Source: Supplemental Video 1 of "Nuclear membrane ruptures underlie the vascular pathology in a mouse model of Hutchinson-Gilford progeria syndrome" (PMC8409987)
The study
The authors ask how progerin, the mutant nuclear lamin protein made in Hutchinson-Gilford progeria syndrome, affects the nuclei of arterial smooth muscle cells, using cultured cells and a mouse model.

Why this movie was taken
It belongs to the time-lapse experiments on live cultured cells. The cells are immortalized mouse aortic smooth muscle cells with doxycycline-inducible human progerin; doxycycline was added about 24 h before imaging. Green is GFP carrying a nuclear localization signal: it is normally held in the nucleus, and green signal in the cytoplasm is the authors' readout of a break in the nuclear membrane. Grey is the transmitted-light (DIC) image, superimposed, showing cell outlines. Single panel, confocal, 20x objective, composites of 10 z-sections 1 µm apart. Images were captured every 10 min; no clock is visible in the two frames seen. Scale bar 20 µm.

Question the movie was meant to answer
Where is the nuclear-targeted GFP in progerin-expressing cells over time, does its location change, and what becomes of the cells?

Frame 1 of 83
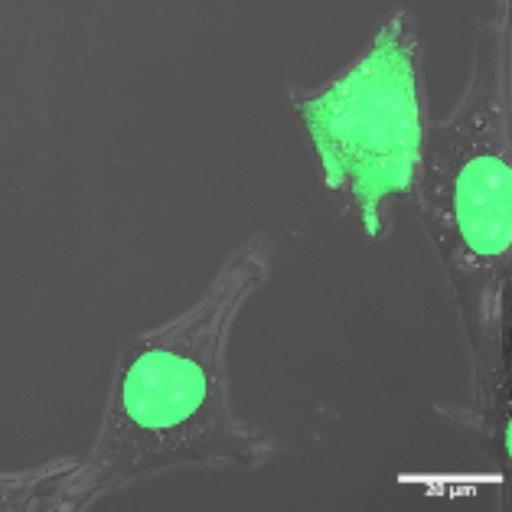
These are aortic smooth muscle cells about a day into progerin induction, and the movie asks whether their nuclear envelopes hold. Normally, importins carry NLS-GFP through the nuclear pores faster than it leaks out, so the reporter stays in the nucleus as long as the membranes are sealed. The lamina beneath the inner membrane supports the envelope against forces from the cytoskeleton. Progerin keeps its farnesyl lipid anchor and accumulates at the inner membrane; in other work it stiffens the lamina and distorts nuclei.

The cells are already in different states. Two spread cells keep NLS-GFP in smooth-edged nuclei with no visible signal in the cytoplasm, so their envelopes are working barriers. In the cell between them and toward the upper edge of the group, the reporter fills the cytoplasm out into the protrusions, with only a faint nuclear outline remaining. By the authors' readout, its envelope has already ruptured. Mitotic envelope breakdown is less likely because this cell is flat and spread rather than rounded, though a recent division or impaired import can't be excluded from one frame. Its signal looks saturated, so how much GFP remains in the nucleus is unclear. Later frames can show whether it reseals and re-imports the reporter, or dies.

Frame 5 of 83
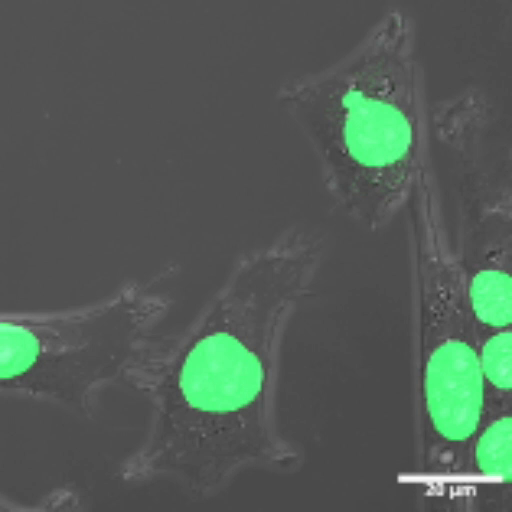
The ruptured cell has repaired its nuclear envelope, at least functionally. Over about 40 min its cytoplasm loses NLS-GFP steadily, first from the protrusions and then down to faint traces around the nucleus, while the nucleus stays bright. An open hole would let the reporter leak back out, so the barrier has probably resealed and importins are clearing the cytoplasm through working pores. This weakens the earlier alternative of impaired import. In other cells, BAF and ESCRT-III close such holes within minutes; neither is labelled here.

As the cytoplasm clears, the nucleus reveals a bulge on one side that becomes a rounded, GFP-filled bleb on a narrow neck. It probably marks a weak spot in the lamina, and perhaps the rupture site, though the break itself was not seen. The cell stays spread, so this rupture has not killed it so far. Its neighbours keep NLS-GFP nuclear even as they migrate and carry their nuclei along, one by roughly 35 µm.

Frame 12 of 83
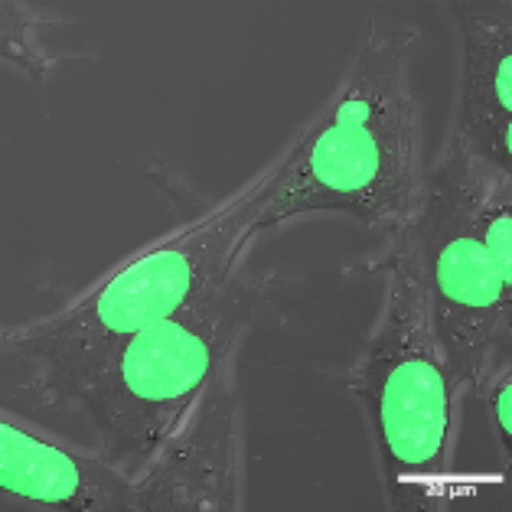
The same cell's nuclear envelope breaks a second time and then recovers, so the first repair restored the barrier without removing the weakness. Within 10 min of the near-clear state, NLS-GFP floods back into the cytoplasm. It builds to a peak at about 30 min, so the hole probably stayed open or reopened, with leakage outrunning import. Over the next 40 min the cytoplasm clears to faint traces, slowly at first and then quickly, consistent with resealing and re-import. Mitosis doesn't fit, because the nucleus and its bleb keep their outline, faintly even at the peak of the leak.

The bleb persists and widens from roughly 4 to 5–6 µm, suggesting that the lamina around it has not regained its strength; it may be the rupture site, but the break is not resolved. The cell body narrows as the leak grows and spreads again by the end, so contractile force may contribute, though narrowing could also follow from migration.

The cell survives this rupture too. Its neighbours keep NLS-GFP nuclear even as two cells crowd together until their nuclei touch in projection, so movement and crowding alone do not break these envelopes.

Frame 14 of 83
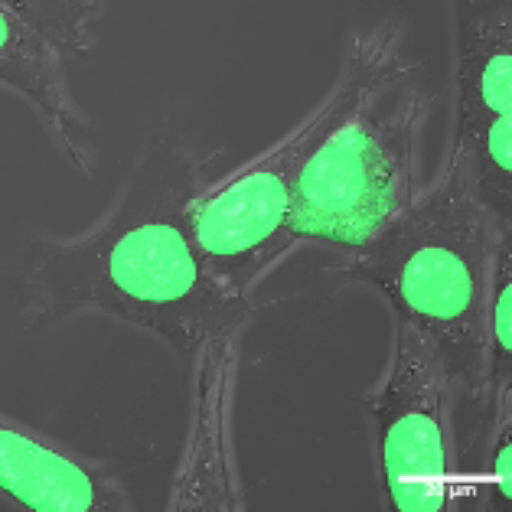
The same cell's nuclear envelope fails for a third time, so its repairs restore the barrier only briefly. Within 10 min of near-clearance NLS-GFP spreads through the cytoplasm, and 10 min later it is brighter still, so leakage is outrunning import. The leak appears before the cell body visibly compacts, so gross shortening probably isn't the trigger here, although local actomyosin force could be. Compaction may itself add to the brightness by concentrating the reporter.

The bleb is distinct when the leak begins, then can no longer be told apart from a tapered nuclear end. It may have collapsed as its contents escaped, or bright cytoplasm may be masking it.

A neighbour's nucleus advances about 20 µm in 10 min to lie beside this cell, and its outline stays smooth. The small GFP patch on its far side is probably a process of the leaking cell passing over or under it. A leak of its own should spread through its cytoplasm, which remains dark.

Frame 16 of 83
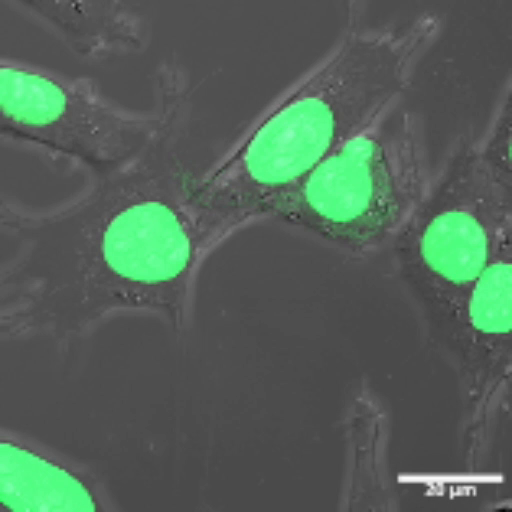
The cell restores its nuclear barrier for a third time. NLS-GFP drains from the cytoplasm over 20 min, to a faint rim around the nucleus and in its process, while the nucleus stays bright. Resealing followed by importin-driven re-import fits best. The leak turned around sooner than in the second episode, so the hole was probably smaller or closed faster.

The bleb reappears at the same nuclear pole as the cytoplasm dims, about 6 µm wide on a defined neck. Either the bright cytoplasm had masked it, or it partly collapsed and refilled as import restored the nuclear contents. Either way, resealing the membrane does not undo the deformation, which suggests a lasting local lamina defect.

The GFP patch beyond the neighbour's nucleus fades in step with this cytoplasm, and a faint strand now links the two, supporting a process of the leaking cell. That neighbour moves its nucleus another 15 µm or so, alongside the blebbed one, without leaking.

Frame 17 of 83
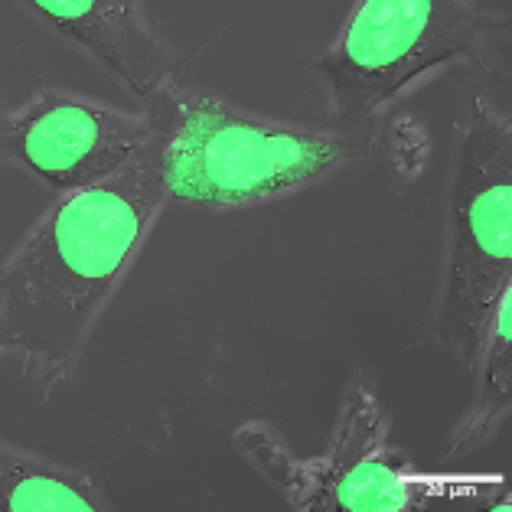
The same cell's nuclear barrier fails for a fourth time: its cytoplasm, nearly cleared in the last frame, fills with NLS-GFP out to the cell edge, so leakage again outruns import. The repeated seal-and-break cycle fits a lasting weakness in the lamina that membrane repair does not correct.

This time the bleb stays distinct on its neck, still about 6 µm wide, so leakage need not collapse it; masking or the viewing angle may explain why it was lost in the third episode. The bleb now faces the tapered end of the cell, which has drawn in its long process and become a compact teardrop. Contraction may have pressurised the nucleus, but the order of compaction and leak is not resolved.

The nucleus that lay alongside has apparently moved away by nearly 30 µm with its barrier intact. That is very fast for 10 min, so frames may have been skipped and more time elapsed.

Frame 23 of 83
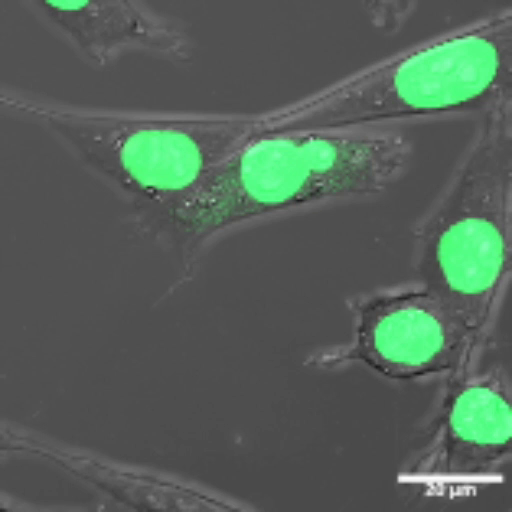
The same cell closes its fourth leak, then its nuclear barrier fails a fifth time. NLS-GFP drains gradually from the cytoplasm over about 40 min, leaving faint traces at the cell's ends. Within the next 10 min it refills the cytoplasm on both sides of the nucleus, then visibly dims again by the end. Resealing and re-import have probably begun, though clearance is incomplete.

This leak appears while the cell is extended, not drawn into a teardrop, which further weakens gross compaction as a required trigger. A neighbour has migrated up against the cell, but local pressure from it is only a guess.

The bleb stays about 6 µm wide on its neck through both leak and recovery, fitting a persistent lamina defect that membrane repair leaves in place. The approaching neighbour and a long, stretched cell alongside keep NLS-GFP nuclear, so migration and elongation alone do not breach these envelopes. Another cell near the upper edge shows faint reporter speckles beside its nucleus for a single frame, possibly a small, quickly sealed leak, though the signal is too weak to be sure.

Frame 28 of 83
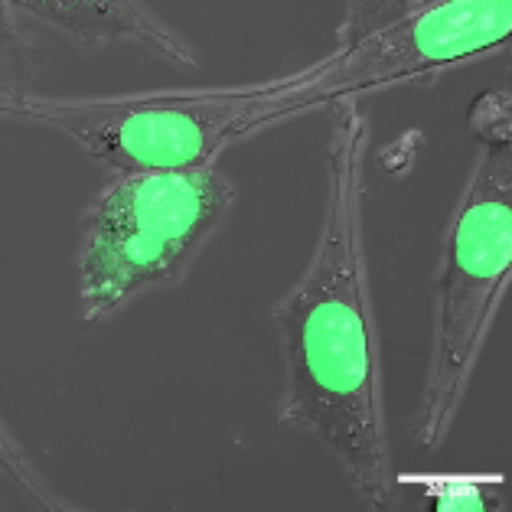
The blebbed cell completes its fifth repair, then its nuclear barrier fails a sixth time. NLS-GFP drains from its cytoplasm over about 40 min until almost none remains, then refills it within 10 min, with the brightest patches toward the tapered end that the bleb faces. That could reflect the leak's direction, but a thicker or folded cell end would also look brighter.

Clearance continued while the cell was most compact, with its nucleus close against a neighbour's, and the leak came after it had re-spread. Neither compaction nor crowding is therefore sufficient to break this weakened envelope. The bleb swings with the reorienting nucleus and persists at 6–7 µm, as expected of a defect fixed in the lamina.

A second cell now clearly ruptures, the one near the upper edge that had shown faint speckles: its process, dark just before, fills with NLS-GFP, then dims strongly within 10 min. Its nucleus is out of view, so resealing is only probable. Another neighbour spreads from a compact shape, its nucleus broadening without leakage.

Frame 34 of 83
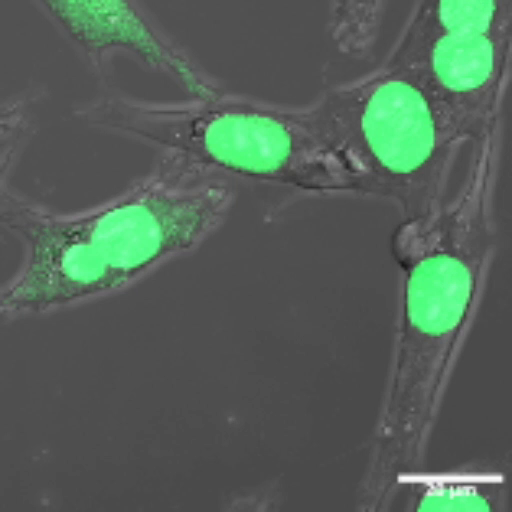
The blebbed cell repairs its sixth leak, then its nuclear barrier fails a seventh time. NLS-GFP drains from the cytoplasm within 20 min, refills it in the next 10, then clears only partly. It rebounds as the cell narrows into a spindle and dims again as the cell re-spreads, still visible throughout. The hole may have reopened before re-import finished, although narrowing could also concentrate the reporter. The bleb grows to about 8 µm, so the weakened lamina is probably yielding further, with flattening a possible contributor.

The second leaking cell dims to near-dark, shows a faint pulse, then refills its process far more strongly. This supports the resealing inferred earlier and shows that recurrent rupture is not unique to one cell.

A stretched neighbour narrows its trailing end, and its nucleus apparently shifts about 45 µm along its long process in 10 min, perhaps by recoil, without leaking. Two small, round nuclei that now touch were apart 10 min earlier, so this pair is not another bleb.

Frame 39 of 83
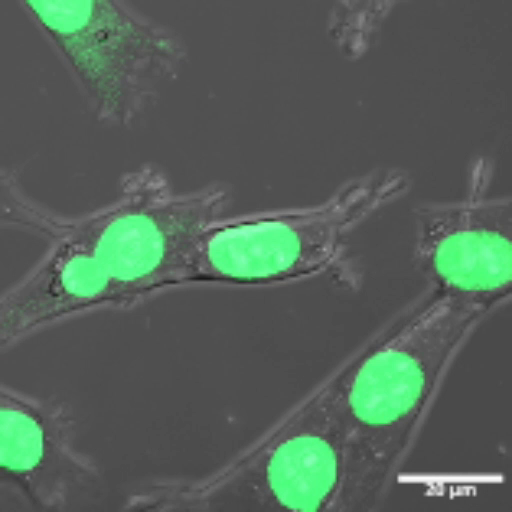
The blebbed cell nearly completes its seventh repair, then its nuclear barrier fails an eighth time. NLS-GFP falls to a faint residue around the nucleus, floods the cytoplasm within 10 min, and is mostly cleared 20 min after that. Resealing and import evidently still work after many breaks, while the 8 µm bleb remains on its neck, so the lamina defect outlasts each repair.

The second leaking cell stays bright in its process for about 20 min and then clears almost completely over the next 20, so its barrier probably stayed open before resealing. Its cytoplasm brightens again as its long process shortens into a broad end. Its nucleus comes into view still bright and, as far as visible, smooth-edged. Another rupture is likely, though shortening could have concentrated leftover reporter.

A nucleus in another cell carries a small pointed protrusion with a dark cytoplasm, so an envelope can deform without detectable leakage. Two neighbouring nuclei press together and separate, then one cell draws in its rear and moves against the blebbed cell. Both keep their reporter nuclear, so contact alone still does not breach them.

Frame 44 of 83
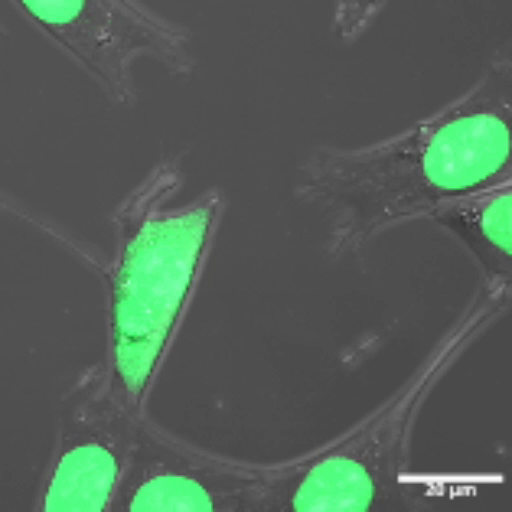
The blebbed cell clears its eighth leak almost completely, then its nuclear barrier fails a ninth time. NLS-GFP re-enters the cytoplasm while the cell is still extended and spreads further over the next 10 min; only then does the cell shrink into a compact wedge, so gross compaction followed this rupture. The intense signal probably combines continued leakage with concentration in a thicker, smaller cell. The bleb is distinct as the leak spreads, then is lost in the bright cytoplasm. A dark crease may mark its neck, but collapse can't be excluded. Recovery is not yet visible.

The second leaking cell brightens as its process narrows, then clears over about 30 min while its nucleus stays bright, fitting another resealing and re-import.

The neighbour beside the blebbed cell apparently lets go and recoils about 40 µm to the tip of its long process, rounding up and re-spreading within 10 min. Its reporter stays nuclear throughout, arguing against mitosis and showing that a sound envelope withstands abrupt shape change.

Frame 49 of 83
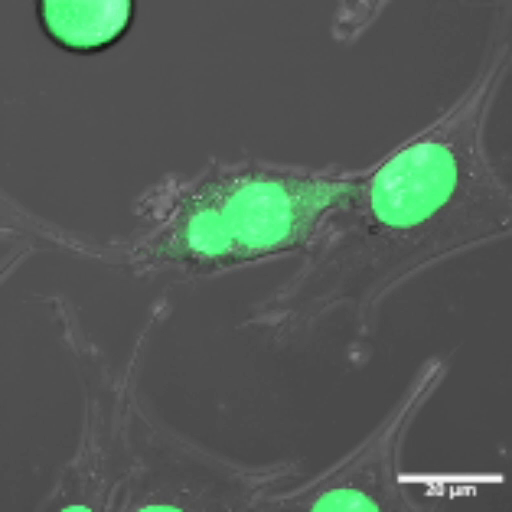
The blebbed cell repairs its ninth leak, then its nuclear barrier fails a tenth time. NLS-GFP drains to faint traces over about 40 min as the compact cell re-spreads, then refills the cytoplasm within 10 min while the cell stays spread. A migrating neighbour, its own barrier intact, had already reached the cell, so its pull or push could contribute. The bleb re-emerges about 8 µm wide as the cytoplasm dims, favouring masking over lasting collapse. The dark crease I suggested as its neck more likely lay at its far edge, where dark granules now sit.

The second leaking cell's fate diverges. NLS-GFP floods its flat processes, and within 10 min it withdraws them and becomes a smooth, uniformly bright sphere that stays round for at least 30 min. Mitosis would dissolve the envelope and round the cell. Rupture followed by detachment or death is also possible, although the retained GFP suggests that its plasma membrane is still intact. Division or re-spreading would distinguish these outcomes.

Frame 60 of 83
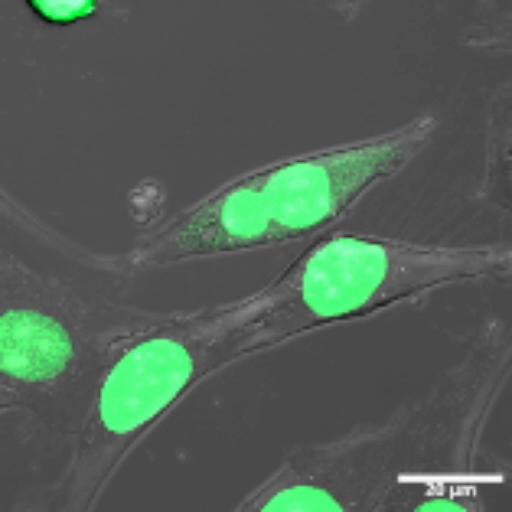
The blebbed cell repairs its tenth leak, then its nuclear barrier fails an eleventh and a twelfth time. NLS-GFP drains to a trace over about 40 min, floods the cytoplasm within the next 20, is mostly cleared again about 30 min later, then refills it within 10 min and is already dimming by the end. Import and resealing still work, but each repair holds only briefly. Both breaks occur in a spread, spindle-shaped cell without rounding. The bleb widens from roughly 8.5 to 9.5 µm while the main nuclear body keeps its size, so the weak part of the lamina is probably still yielding between repairs. A neighbour's nucleus lies alongside when the last leak starts and moves away by nearly 20 µm only afterwards, so its departure did not trigger that break.

The rounded second cell turns angular, then ragged, and shrinks without visibly re-spreading. This favours death after rupture over mitosis, although division partly out of view can't be excluded.

A cell below, its nucleus mostly out of view, shows a haze of reporter beside the nucleus for a single frame, gone 10 min later, so it probably leaked briefly and resealed. Other neighbours move beneath the blebbed cell with NLS-GFP still nuclear, again showing that intact envelopes tolerate movement.

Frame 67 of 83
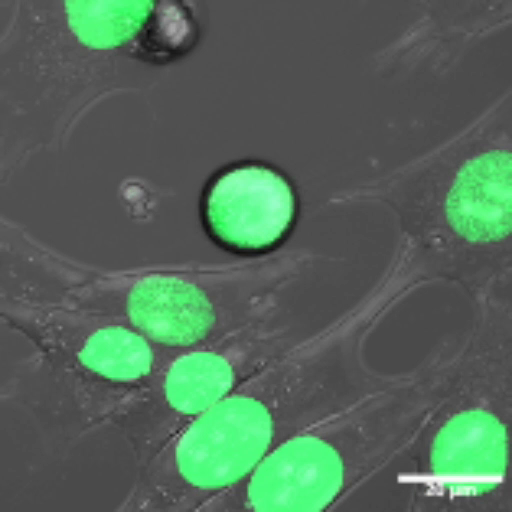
The blebbed cell seals its twelfth leak, reseals again after a faint thirteenth, and then abruptly rounds up. Its cytoplasm had stayed clear for at least 10 min while the bleb sat on its neck. Within the next 10 min the spindle becomes a smooth sphere filled with NLS-GFP, and the nuclear outline and bleb are no longer visible. Mitotic entry would dissolve the envelope and round the cell this way; death after another rupture could look the same this early.

A neighbour shows the mitotic version. Its GFP-filled sphere splits over about 30 min, then yields two small nuclei in dark, re-spread cytoplasm, so its daughters rebuilt working envelopes, one with pointed ends.

The second leaking cell probably died: its shrunken body loses its NLS-GFP within 10 min and remains as a dark remnant, as expected once the plasma membrane fails. A cell below, possibly the one that leaked briefly there earlier, fills its cytoplasm on both sides of the nucleus and clears within about 20 min. Its nucleus keeps a small nub at one pole after resealing, perhaps a herniation at a weak spot.

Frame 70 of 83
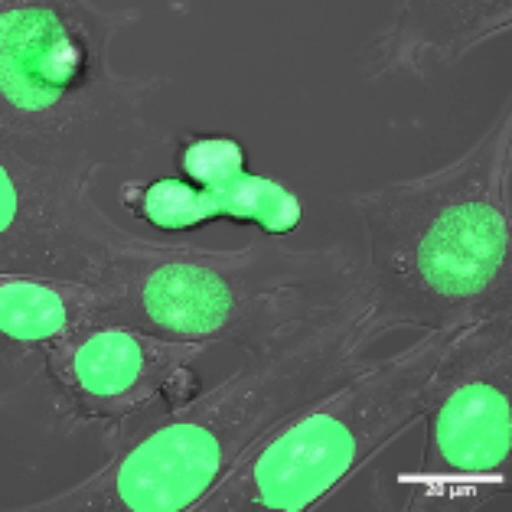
The blebbed cell fails to round back into a normal state and breaks into lobes, either dividing abnormally or dying. It stays a smooth, NLS-GFP-filled sphere for about 20 min, then within 10 min becomes a three-armed body with lobes about 10 µm wide. Three-way cleavage from a multipolar spindle would fit this timing and shape; apoptotic blebbing would too. The retained reporter suggests the plasma membrane is still sealed, and no separate nuclei are visible. Re-spreading daughters or GFP loss would decide it.

The pair I took for daughters moves apart with cytoplasm still dark, so their barriers hold. One briefly shows a thin GFP-filled tail pointing toward its sister, possibly a leftover chromatin bridge or a nuclear herniation.

The second cell's dead remnant moves with a neighbour and comes to overlap its nucleus, so it is probably stuck to that cell or engulfed. The neighbour's NLS-GFP stays nuclear.

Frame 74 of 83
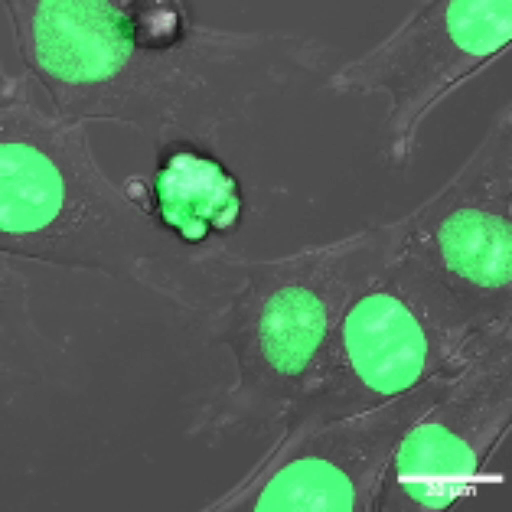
The cell that ruptured repeatedly is now probably dying by apoptosis rather than dividing in three. Its arms shorten and merge unevenly within 10 min. It then throws out many small NLS-GFP-filled blebs, most of which are gone 10 min later, leaving a rounder body. By the end it is a tight cluster of knobs, about 15 µm across. In apoptotic cells, caspase-cleaved ROCK1 drives the forceful contraction and blebbing [PMC8087448]; caspases are not labelled here. No daughters or separate nuclei appear, which weakens my multipolar-cleavage reading. The retained reporter suggests the plasma membrane is still mostly sealed. Repeated rupture may have damaged its DNA, but this sequence alone cannot show that rupture caused death.

The neighbour carrying the second cell's remnant probably ruptures as well. Within 10 min its nucleus loses nearly half its NLS-GFP signal while other nuclei stay constant, and faint speckles appear in its wide, thin cytoplasm; over the next 20 min the nucleus brightens almost to its earlier level, fitting resealing and re-import. Some specks could be shed by the dying cell, but that would not dim this nucleus. The remnant shifts from over the nucleus to beside it, so it may have pressed on the envelope, which is a guess.

Another neighbour carries its nucleus nearly 40 µm in about 20 min to lie beside a second cell, and both envelopes hold.

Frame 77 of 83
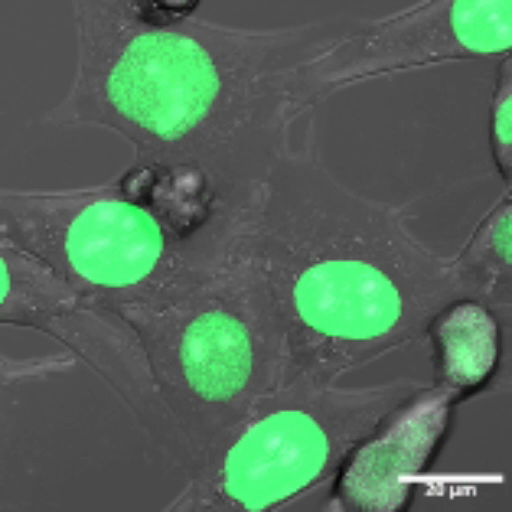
The repeatedly ruptured cell is dead. Its knobs first merge into a rounder, swollen body, with NLS-GFP dimmer in the centre and a wide dark margin around it. Within the next 10 min almost all the reporter is gone, leaving a granular remnant that then shrinks into clumps beside a neighbour's nucleus. Blebbing, swelling and abrupt GFP loss fit apoptosis passing into secondary necrosis as the plasma membrane fails. This settles the earlier question against division, although the movie still cannot say whether nuclear rupture caused the death.

A cell below, with NLS-GFP held in its nucleus at first, now appears to enter mitosis. It draws in to a narrow, thick body as the reporter fills its cytoplasm around a still-visible nucleus; 10 min later the nuclear outline is gone, and 10 min after that the signal occupies two similar bodies joined by a thin neck. Loss of the envelope followed by a furrow in the middle fits mitotic breakdown and cytokinesis better than rupture, though a dumbbell-shaped retraction or an abnormal division remains possible until nuclei reform.

The remaining neighbours keep NLS-GFP nuclear, though one nucleus has become angular and another keeps a pointed nub at one end.

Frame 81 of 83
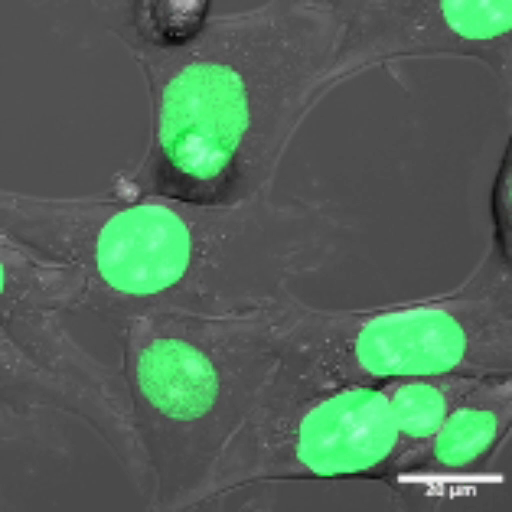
The dumbbell-shaped cell has divided, and its daughters have rebuilt nuclear envelopes that can hold the reporter. Within 10 min, NLS-GFP concentrates into a small, ragged nucleus in the lower body, with a faint cytoplasmic remainder, and into another in the upper body. Ten minutes later the cytoplasm is dark, as expected when newly sealed membranes and pores support import. Two reporter-retaining nuclei about 30 min after the old envelope gave way confirm mitosis, though a rupture just beforehand can't be excluded.

The daughter nuclei lie close together, about 10 µm wide, with points where they touch, then become smoother and separate. The points could reflect a brief chromatin bridge or simple contact. A tiny GFP speck nearby may be a micronucleus or debris.

A neighbour's angular nucleus, the one that had dimmed and recovered beside the second cell's remnant, slides over the dead blebbed cell's remnant, and a groove appears where they overlap. Engulfment is possible, but so is stacking. Its NLS-GFP stays nuclear, as it does in the crowded nuclei beside the daughters.

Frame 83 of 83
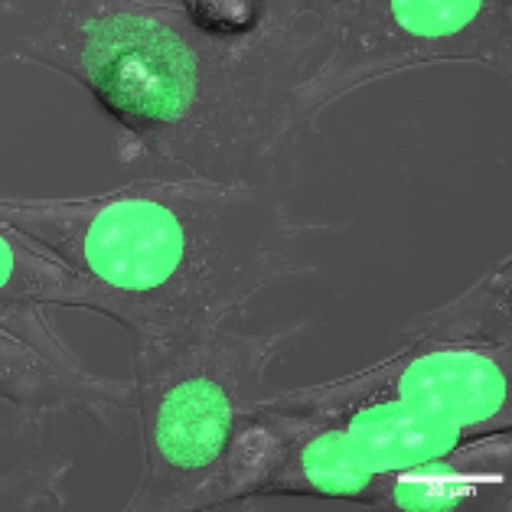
The neighbour whose nucleus overlies the dead cell's remnant is probably losing its nuclear barrier again, about an hour and a half after its first dimming and recovery. Over 20 min its nuclear NLS-GFP falls by about 40%, the nuclear edge turns ragged, and faint reporter speckles appear just outside it, mainly at one pole. A leak diluted into a large, thin cytoplasm would fit. Other nuclei stay bright, so a general imaging change does not explain it, although flattening of this nucleus could add to the dimming. The cell stays spread, which argues against mitosis. The remnant travels with this nucleus and now overlaps its middle, favouring attachment or engulfment, but whether it strains the envelope is only a guess.

One daughter nucleus apparently slides past the large nucleus beside it and emerges on the far side. Both daughters keep their reporter nuclear, so their rebuilt envelopes withstand crowding.

The movie ends before this latest suspected leak can reseal. Overall, it shows repeated rupture and repair followed by death in one cell, while many neighbours keep intact barriers; it cannot prove that rupture caused that death, or, without a progerin-free comparison, that progerin caused the ruptures.

